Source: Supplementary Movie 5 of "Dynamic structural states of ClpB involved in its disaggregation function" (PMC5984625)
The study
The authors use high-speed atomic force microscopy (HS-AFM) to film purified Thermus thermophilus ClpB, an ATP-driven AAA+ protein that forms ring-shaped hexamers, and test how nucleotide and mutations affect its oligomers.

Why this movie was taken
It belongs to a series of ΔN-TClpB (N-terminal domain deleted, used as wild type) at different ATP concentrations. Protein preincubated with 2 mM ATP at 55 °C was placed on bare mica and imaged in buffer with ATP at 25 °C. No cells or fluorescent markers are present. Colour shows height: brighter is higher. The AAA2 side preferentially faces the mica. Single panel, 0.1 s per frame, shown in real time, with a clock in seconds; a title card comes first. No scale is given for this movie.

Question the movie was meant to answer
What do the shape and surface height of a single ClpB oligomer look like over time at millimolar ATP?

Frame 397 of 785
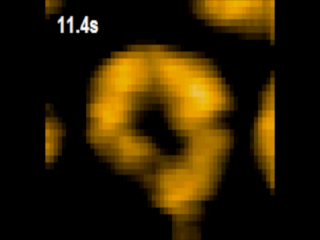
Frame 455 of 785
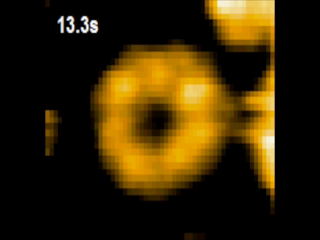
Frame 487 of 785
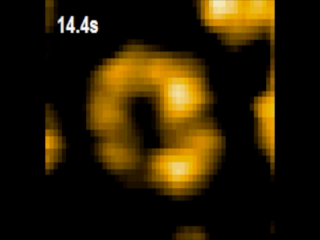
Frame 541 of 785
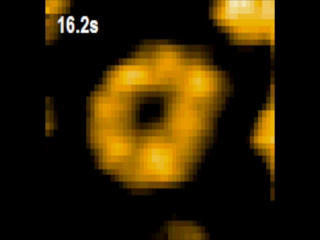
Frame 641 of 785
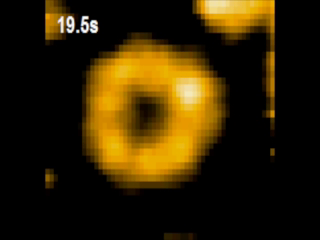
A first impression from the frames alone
Two distinct open states: a long-lived split with a two-subunit arc and a shorter opening one joint away. Seen in frames: at 11.4-12.3 s and again at 14.4-15.4 s the gap lies between the lower-left and bottom subunits, leaving a short lower arc of about two subunits, and the shapes at 12.3 and 14.4 s are very alike. At 19.8 and 22.4 s (and earlier at 0.4 and 4.2 s) the gap lies one joint further round at the left, so the lower arc holds about three subunits. By the notes, each of the two split episodes lasts about 1.5 s (the break moved back to the left joint in at least one scan, at 12.6 s), while the left-joint openings before 19.8 s last only a few tenths of a second. Inference: the oligomer may return to a defined 4+2 state rather than opening at random, and the 3+3 form may be a less stable neighbour or intermediate.

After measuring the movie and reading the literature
Protein ring opens at neighbouring joints
In one filmed ClpB ring, two of the three openings lasting over a second were at the same joint and the third was one joint away and just as long, so the film does not show a stable 4+2 state beside a short-lived 3+3 one.

ClpB rings are known to distort and break while hydrolysing ATP. The first reader proposed two defined open states in one ring: a long-lived 4+2 split and a shorter 3+3 opening one joint away. Three tests were needed: dwell time by joint, a real second seam, and repetition in other oligomers. The first came out against the claim, the second is incomplete, and the third found the pattern in 0 of 4 comparable movies.

I unwrapped 244 scans around the ring and followed the lowest joint. Three openings last over a second. Two are at the lower-left/bottom joint (11.4-12.5 s and 14.1-15.7 s), with gap centres within 3 degrees and average images correlated at 0.91. The third, 19.8-21.4 s, lies about 55 degrees away, one joint round. At a strict threshold no gap falls between the two sites; at a looser one a few isolated scans do.

The kinetic claim fails: the left-joint episode was open in 16 of 17 scans, as long as the others. Only the earlier left-joint events are brief. The top and right joints open too. Some steps do fit an intermediate: a brief left opening 0.4 s before the first episode, and one direct left to lower-left step. They are too few to test.

The 4+2 label needs a second seam at the right joint. That joint is below 0.6 of its flanks in 27 of 46 scans, against 5 of 152 in closed rings, so it is weakened but seldom fully open. Height falls the same way along both arcs, as in the paper's half-spiral model, and arc lengths suit roughly two, then three, subunits. A single-gap ring with a dip remains a serious rival. Lobe separation does not decide it, because the 10 uM movie gives similar angles.

Reopening at the same joint is weak evidence of memory. Two of three long openings would share a joint 44% of the time by chance, other joints opened between the two visits, and no weakening was detected while the ring was closed. The images also match mainly because the gap is in the same place.

The nearest opened paper is the source itself, which reports half spirals, breaking seams and changed partners and no rotary shift; its reviewers doubted seam assignments. Abo1 opens at random positions. What is left is one oligomer's joint-by-joint record, with a seam displaced by one joint. Subunit number, nucleotide state and surface contact are untested.

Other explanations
(a) Single-gap open ring or spiral with a shallow dip on the right, about 35%. For: the dip passes 0.6 in only 27 of 46 scans. Against: 5 of 152 in closed rings, and a visible notch.
(b) A defined 4+2 state that is revisited, about 15-20%. For: A-B correlation 0.91. Against: two visits in one molecule, a 0.44 chance of coincidence, and similarity mostly due to gap position.
(c) A weak joint caused by mica or neighbours, about 30% as a contributor. For: the oligomer stays put and neighbours touch it at the right. Against: joint 255 was not lower in the closed interval (0.91, against 0.89 before and 0.95 after); the preferred joint later changes. Not directly testable here.
(d) Scan artefact, <5% for A, B and L, which last 12-17 scans; likelier for one-scan gaps.
(e) Display scaling varies between scans but does not move gap angles.

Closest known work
PMC5984625 (source, opened), the nearest: same movies; 3+3 half spirals, seam breaks, changed partition after reclosing. Left as new: a joint-by-joint record of one oligomer, a seam displaced by one joint, and possible unequal arcs.
PMC8376356 (opened at passages): 3D models from these images, dimer of trimers with opposite seams; no 4+2 or timing in passages read.
PMC6917787 (opened at passages): Abo1 by HS-AFM, random order of ring opening with dwell analysis; different protein, no 4+2.
PMC13640644 (opened, only the abstract available): Hsp104 interfaces make biased stochastic transitions along favoured paths; full text unreadable, so overlap is untested.
PMC6987120 (search abstract only): RavA spiral and two-seam closed ring.

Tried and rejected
Counting subunits by angular peaks: six-fold signal is weak and peak number varies with radius. Separation of the two highest lobes (medians 100 and 112.5 deg in A and B, 150 in L): not diagnostic, since 166 of 201 scored distorted scans at 10 uM lie at 105-165 deg. Weakened joint between A and B: not detected. Transition matrix: too sparse; direct steps at ratio <0.55 are lower-left to right 2, right to left 1, left to lower-left 1. Same-joint memory: 2 of 3, chance 0.44.

